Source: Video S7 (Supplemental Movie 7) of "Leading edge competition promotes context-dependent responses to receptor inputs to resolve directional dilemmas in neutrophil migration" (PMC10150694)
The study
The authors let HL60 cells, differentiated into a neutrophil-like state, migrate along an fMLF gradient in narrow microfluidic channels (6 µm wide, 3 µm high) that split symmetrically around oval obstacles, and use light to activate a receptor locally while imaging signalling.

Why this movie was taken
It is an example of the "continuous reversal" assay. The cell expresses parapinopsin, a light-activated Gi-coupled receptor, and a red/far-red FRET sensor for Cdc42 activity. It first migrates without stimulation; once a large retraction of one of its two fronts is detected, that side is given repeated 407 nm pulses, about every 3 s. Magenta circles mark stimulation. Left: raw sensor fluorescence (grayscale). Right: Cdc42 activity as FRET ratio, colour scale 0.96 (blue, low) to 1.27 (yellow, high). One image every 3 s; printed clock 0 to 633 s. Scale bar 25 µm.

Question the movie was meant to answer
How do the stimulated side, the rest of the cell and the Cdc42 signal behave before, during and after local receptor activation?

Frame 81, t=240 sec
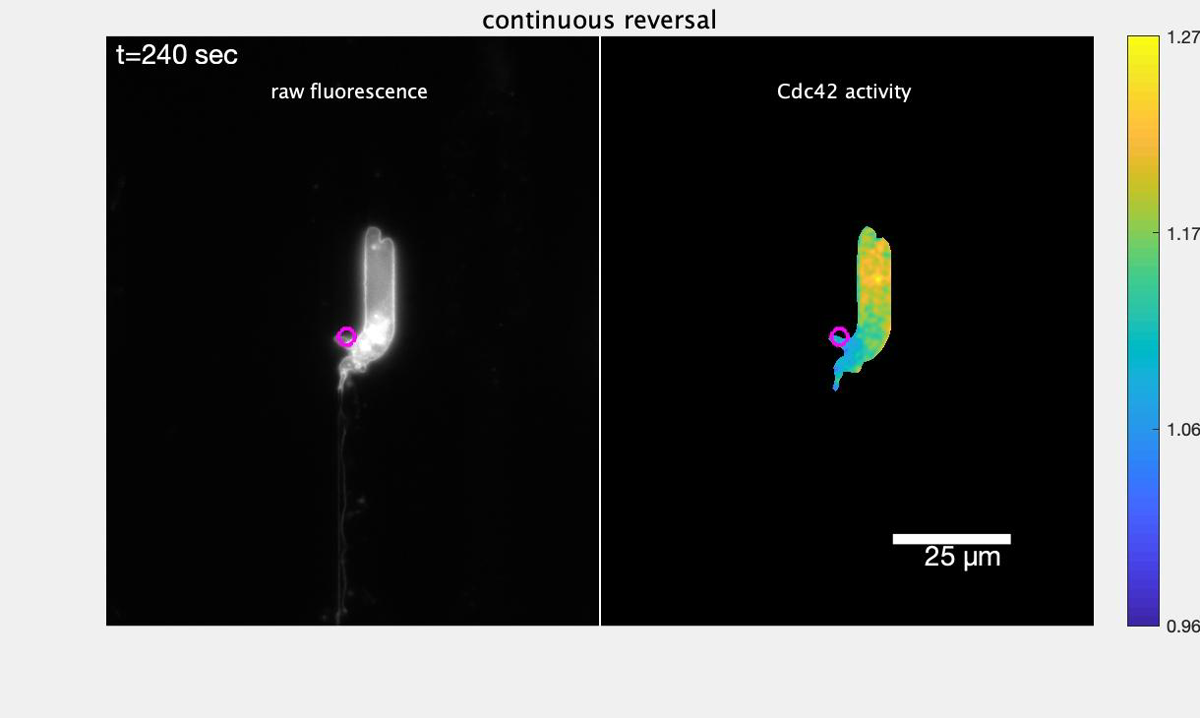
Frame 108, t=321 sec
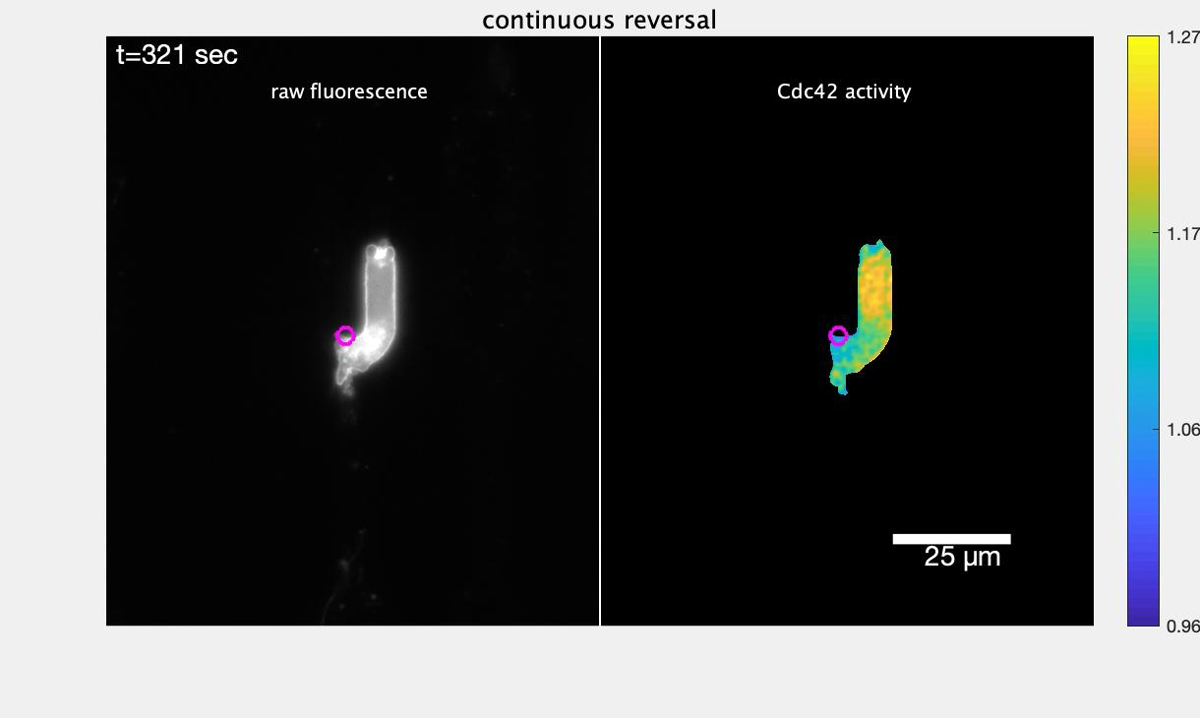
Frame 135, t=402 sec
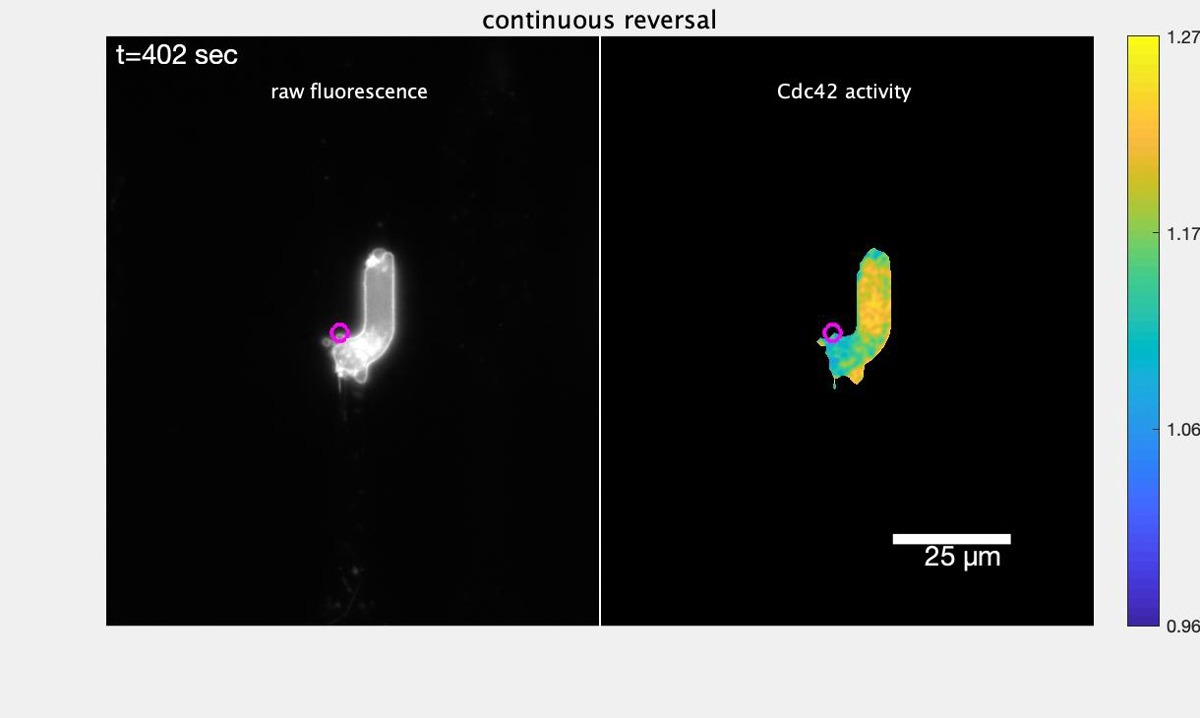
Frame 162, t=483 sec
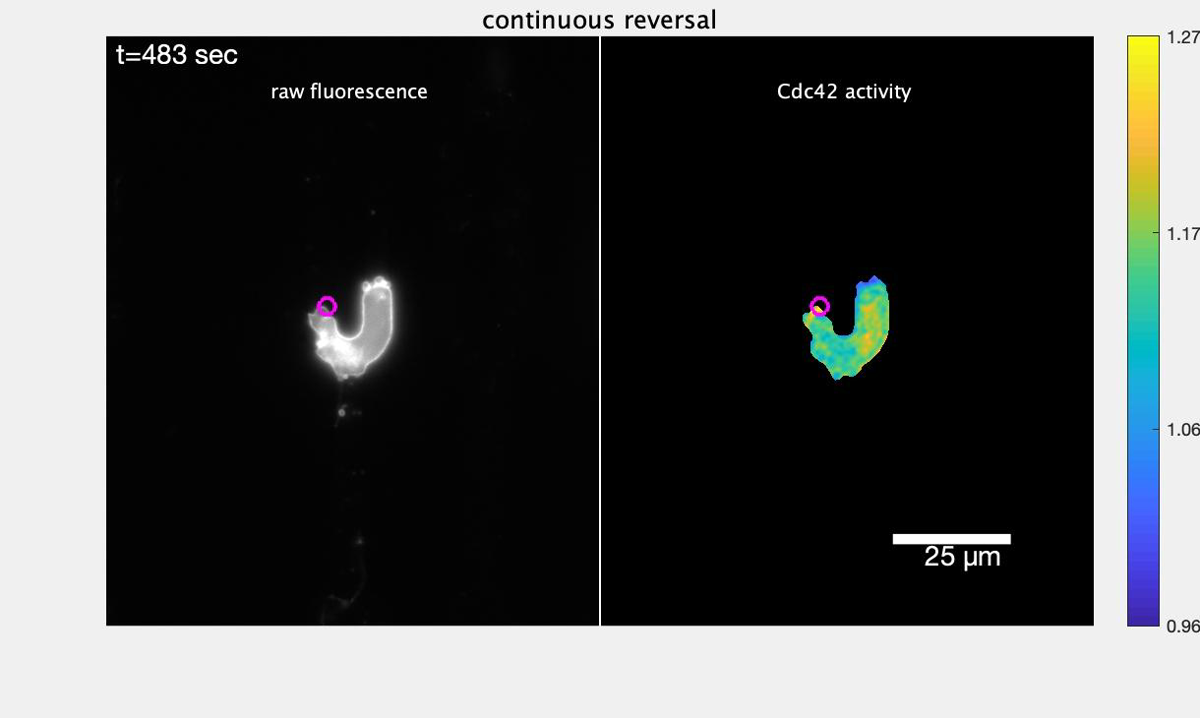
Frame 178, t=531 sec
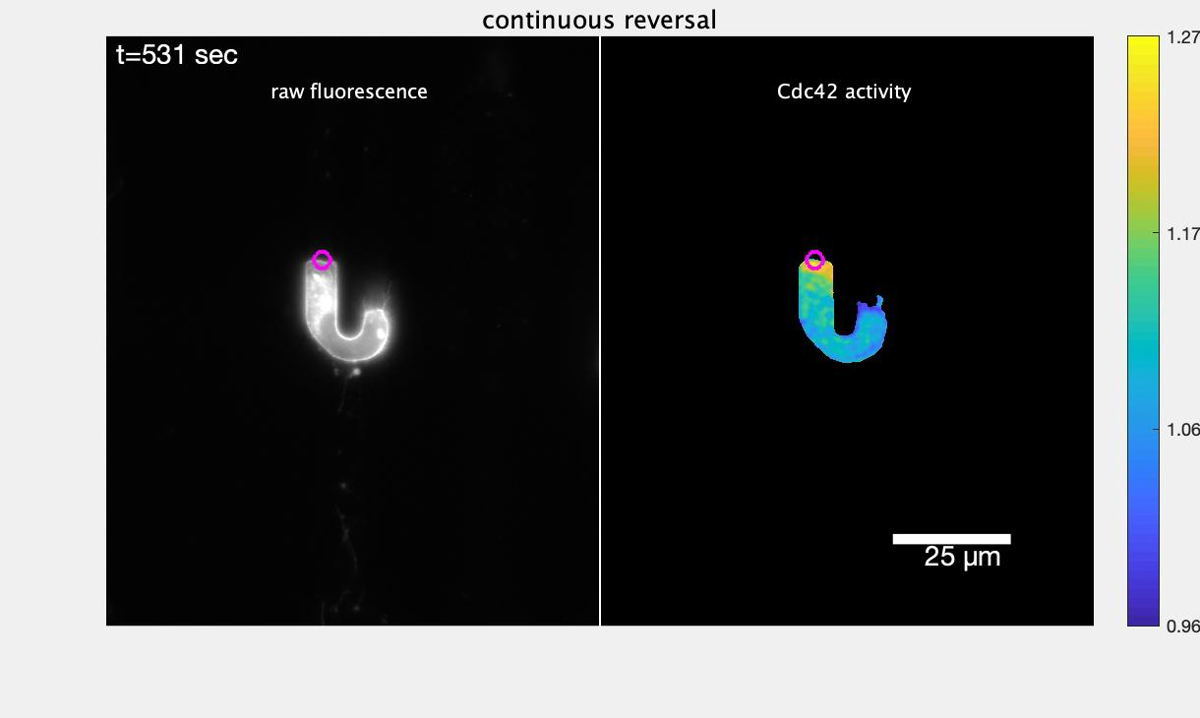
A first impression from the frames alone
A Cdc42-rich domain persists for over two minutes behind a non-protruding, low-Cdc42 cap. Seen: the shaft stays near 1.2 while the end falls to about 1.11-1.17, then below 1.1, and only makes transient points or retracts. Established: active Cdc42 normally marks the protruding edge, though in other HL60 reversals the side with more Cdc42 is not always the driving front. Inference: the front signalling domain has detached from the leading edge. Either the effector step to actin has been lost at the tip, or a contractile, rear-like patch has formed at the end of a front.

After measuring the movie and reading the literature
A stalled cell front loses Cdc42 tip-first
In one neutrophil-like cell whose leading arm had stalled, the outermost few micrometres lost the 'front' signal Cdc42 and became folded and blebbing, while the arm just behind kept a high signal for minutes before the cell reversed.

The deciding tests, actin, myosin or RhoA in the same arm and ROCK inhibition, cannot be run on these movies. What follows is therefore a description of Cdc42 and shape, with an inferred mechanism.

A neutrophil front normally has its highest Cdc42 activity at the protruding edge. In this reversing cell the winning arm does the opposite. Its outer 4 um, measured away from the mask rim, was 0.098 ratio units above the shaft while advancing, level when stalled, and below it in all 59 frames from 91 to 149. The inversion lasted about 300 s. It is small, about 0.04 on a scale of 0.31, and the side edges show a registration bias just as large, so the rim itself is not evidence. The core difference does not depend on brightness.

The raw fluorescence shows what the ratio picture hides: by frames 88-94 the smooth front gives way to round blebs, then by frame 106 to a bright, folded cap, and this end later trails the reversed cell. The simplest account is that the tip had begun to become a rear. In separate cells the authors see myosin rising on average at the initially protruding edge. Lost coupling from Cdc42 to actin is not needed, since Cdc42 is itself lower at the stationary tip. Nor was a domain left behind: the shaft ratio rose before the tip fell, perhaps helped by a general rise during stimulation.

Some results go the other way. Once inverted, the gradient does not track tip speed, and it is shallower during faster retraction. Blebby ends are not always low: rounded early tips and lobes at the old rear are high (supplied sheets). S9 inverts without obvious blebs.

Across movies, both stalled winning arms invert (S7 and S9) and the one advancing winner does not (S8, 0 of 30 frames). S9 inverts before the light marker appears and rights itself on re-advance, so light at the other arm is not required there. Losing arms are weak evidence: 9 of 19 frames in S6, 2 of 11 in S4. The long duration and folded cap rest on one cell.

The paper prints this cell in Fig. 5C without remarking on the low end, and reports that the side with more Cdc42 need not lead, as does its predecessor, PMC8595366, whose kymographs I could not see. What remains new is the within-arm sign change on stalling. It is a modest spatial detail of a known behaviour.

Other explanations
1. Imaging or sensor effect of folded, thick or moving membrane (registration, background, focus): contributes at the rim; ~20% as main cause. For: edge bias as large as the effect, no raw channels to recheck. Against: core measurement, no dependence on brightness, high-ratio lobes elsewhere, reversible sign in S9, none in S8.
2. Loss of coupling between Cdc42 and actin at the tip (first reader's option A): ~5%. Against: Cdc42 is itself lower where protrusion has ceased. Actin was not imaged, so it cannot be excluded.
3. Global rise or flattening of Cdc42 from repeated light or spreading Gi signalling, the tip merely failing to share it: ~15-20% as main cause, likely a contributor. For: whole-cell median rises from 1.12 to about 1.18 during pulsing. Against: cap falls in absolute terms (1.228 to 1.17), and S9 inverts before stimulation is marked.
4. Mechanical block at the channel end: <5%. The obstacle in S1 is roughly 50 um long by eye and the other arm later passes the same height.

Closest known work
Nearest opened: PMC8595366 (passages), same group, straight channels, 78 reversing cells; movement flips at 27 s, before the Cdc42 cross-point at 51 s, with the old front losing Cdc42 late. Same: Cdc42 polarity and direction mismatch. Differs: compares two ends; the passages read do not describe an upside-down gradient within one arm. I did not see its kymographs, which could show it.
PMC10150694 (source, opened): prints the cell in Fig. 5C and edge averages; no profile along the arm.
PMC8595684 (passages): Cdc42 normally highest at the leading edge and falling rearwards; the norm.
PMC4766498 (passages): fibroblast Rho GTPases in protrusion and retraction; precedent in another cell type.
PMC11378911 (abstract only): Rho active in retractions, with ERM then myosin 2; not neutrophils, no Cdc42.
PMC7028084 (abstract only): partial Arp2/3 loss gives blebbing in T cells.
Left as new: the within-arm sign change on stalling (clear in 2 cells) and its minutes-long form with a folded cap (1 cell).

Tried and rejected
Brightness as the cause (cap low when dim and when bright). Rim registration as the whole cause (core measurement, S8 negative), though not excluded without raw channels. Domain stranded by a moving tip (tip was stationary and the shaft ratio rose first). Block by the channel end. Depth of the inversion as a predictor of retraction speed: failed (Spearman 0.14 in frames 91-175). 'Blebs are always low in Cdc42': failed (early tips and rear lobes are high). A first colour-bar calibration was wrong and redone; a first profile script failed.

